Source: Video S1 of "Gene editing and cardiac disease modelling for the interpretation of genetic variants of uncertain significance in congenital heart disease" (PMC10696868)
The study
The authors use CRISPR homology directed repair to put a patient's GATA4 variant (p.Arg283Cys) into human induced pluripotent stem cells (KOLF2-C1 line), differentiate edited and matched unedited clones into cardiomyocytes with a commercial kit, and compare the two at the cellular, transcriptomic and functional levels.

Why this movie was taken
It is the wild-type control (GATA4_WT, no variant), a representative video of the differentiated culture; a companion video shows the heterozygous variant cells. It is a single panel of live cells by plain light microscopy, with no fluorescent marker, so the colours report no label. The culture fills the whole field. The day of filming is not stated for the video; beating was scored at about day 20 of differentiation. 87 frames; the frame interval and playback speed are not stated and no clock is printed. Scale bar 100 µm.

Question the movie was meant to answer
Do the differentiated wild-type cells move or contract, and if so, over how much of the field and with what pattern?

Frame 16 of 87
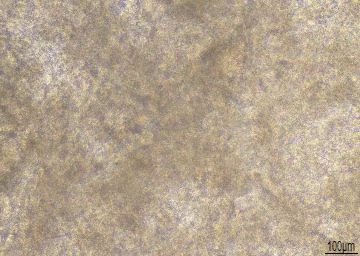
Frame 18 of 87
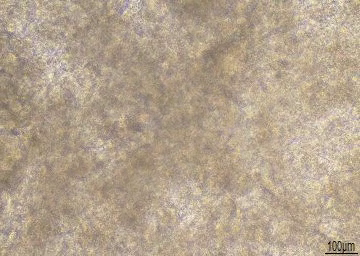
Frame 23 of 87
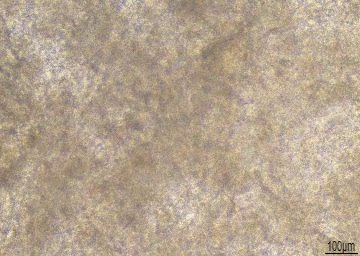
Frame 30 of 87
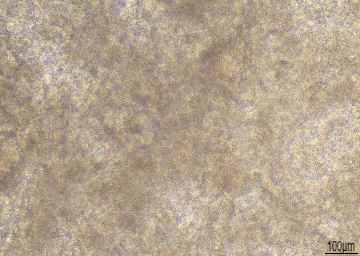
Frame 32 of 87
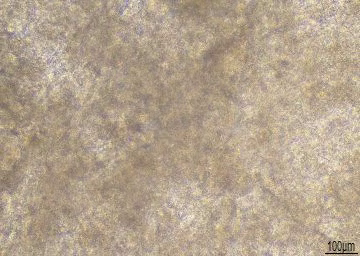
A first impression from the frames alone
Each beat traces an open loop: pull toward the lower edge first, then an inward turn, then return by a different path. Seen: in every beat with a recorded onset that runs on, tissue first moves about 12 to 13 µm toward the lower edge. It then gives back about half of that while moving 7 to 9 µm inward, and afterwards recoils outward. The outbound and return paths differ, so the motion is not one contraction axis played forward and back. Inference: at least two force sources or fibre directions act with a fixed delay, or anisotropic anchorage redirects the load. The near-identical repeat across beats makes this a stable mechanical property of the tissue.

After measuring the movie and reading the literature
Beating heart-cell sheet traces the same loop each beat
In one film of beating human heart cells, every tracked patch swings down, then right, then back by another route in all five complete beats; parts of the sheet shorten at different times, which may be why, but the cause is untested.

What moves the tissue is untested: this field has no calcium, force or sarcomere record, and no off-tissue mark was found as a fixed point. What is seen is the path. A sheet shortening along one axis would move out and back on one line. This wild-type culture does not. In 5 of 5 complete beats all 126 tracked patches drop toward the lower edge, turn right while giving back part of the drop, and recoil by another route: 630 of 630 tile-beats turn the same way. The left half drops 10.9 µm, gives back about 60%, and moves 6.9 µm right. The first reader's description and figures hold, except that the opposite flank loops too, only less.

The loop is not made by processing. A synthetic straight-line beat encloses 0.005 px2 where the real region encloses 8.6, and three colour channels agree. A second tracker finds the same sense in 70 of 70 tiles. The coarsest image band nearly loses the loop, which I put down to static shading without testing it.

Why does it turn? In 5 of 5 beats the right half is stretched horizontally at peak drop and shortened five frames later, a third of a cycle; this holds in all three height bands and for five dividing lines. The left half shortens early and lets go, but clearly only near the top: in the middle it stays shortened, and at the bottom it shortens late. I infer regions contracting at staggered times and dragging one another, about 65% likely. This partly supports 'at least two sources with a fixed delay'. Redirection by uneven attachment or viscoelastic recoil is not excluded, because 86.5% of the motion energy is common translation, and dimming and blurring each beat show some vertical motion. 'Stable mechanical property of the tissue' goes beyond five beats of one field.

The variant movie does not show the same loop. Its sense is mixed in two stretches and mostly reversed in a third (67 of 70 tiles), on poor tracking, so nothing follows about genotype. The delay has no value in seconds.

The source paper scores beating and calcium, not direction of motion (other figures; supplements). Conserved trajectory loops are reported on beating hearts (PMC5387404), and within-beat tug-of-war in hiPSC-cardiomyocyte monolayers (PMC9299844). This is a well-measured new case of a known kind.

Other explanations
1. Anisotropic anchorage or viscoelastic return redirecting one contraction: about 23% as main cause. For: it gives loops and biphasic recoil, PMC5387404 offers it for heart-surface loops, and the middle and bottom left do not follow the simple handover. Against: the right half goes from stretched to shortened beyond rest length while the top left does the reverse, 5 of 5 beats. Not excluded; needs force or calcium data.
2. Out-of-plane motion seen as sideways shift: about 9%. For: mean intensity falls about 1 grey level and sharpness about 8-10% each beat, and the coarsest band does not follow. Against: agreement across colours and fine to medium bands, tenfold area range, regional strain. No focal stack exists to test it.
3. Stage or dish movement: about 1%. For: most motion is common translation. Against: unequal displacement and strain. No off-tissue debris or dish scratch was found to track, so the first reader's named test could not be run.
4. Compression or tracking error: about 1%. Against: synthetic control, second tracker.
5. Rolling shutter: about 1%. For: lower rows lead at onset (0.40 against 0.14 of peak, frame 58). Against: lower rows half-relax later than upper in 5 of 5 beats, by 0.3-0.4 frame; a shutter would advance both, and cannot turn a line into a loop.

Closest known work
Nearest: PMC5387404 (opened by keyword): video tracking of in situ beating hearts reports for every beat 'a well-conserved contraction-relaxation trajectory, which was a kind of hysteresis loop', attributed to viscoelasticity. Same: conserved closed path each beat. Differs: whole-heart surface, another proposed cause, no strain-timing comparison in the passages read.
PMC9299844 (opened): hiPSC-CM monolayers on rigid plastic show multiphasic regional motion; in a model, stronger cells shorten while neighbours stretch, then the balance changes. Same: cell type, within-beat stretch and shortening. Differs: no directed loop in the passages read.
PMC7511828 (opened): hiPSC-CM sheets; contraction from multiple sites, relaxation from the centre, biphasic relaxation. Differs: speed, no loop area in the passages read.
PMC6895104 (opened): strain maps with compressed centre, stretched flanks and timing between contraction origins. Differs: no loops in the passages read.
PMC10643565 (opened): 3D cluster contractility; no loop in the passages read.
Left as new: only a tile-by-tile map of same-sense loops in one cultured field, with regional strain timing beside it.

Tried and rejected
Noise or compression turning a line into a loop (synthetic control; second tracker). Rigid stage motion. Rolling shutter as cause. Colour-dependent artefact. 'Only the active flank loops': both do. A clean left-to-right handover over the whole height: fails in the middle and bottom bands on the left. HDR as a clean comparison: fixed-reference tracking lost lock for frames 1-160, and frame-to-frame closure is poor in 16-17% of tile-steps in its first two stretches.

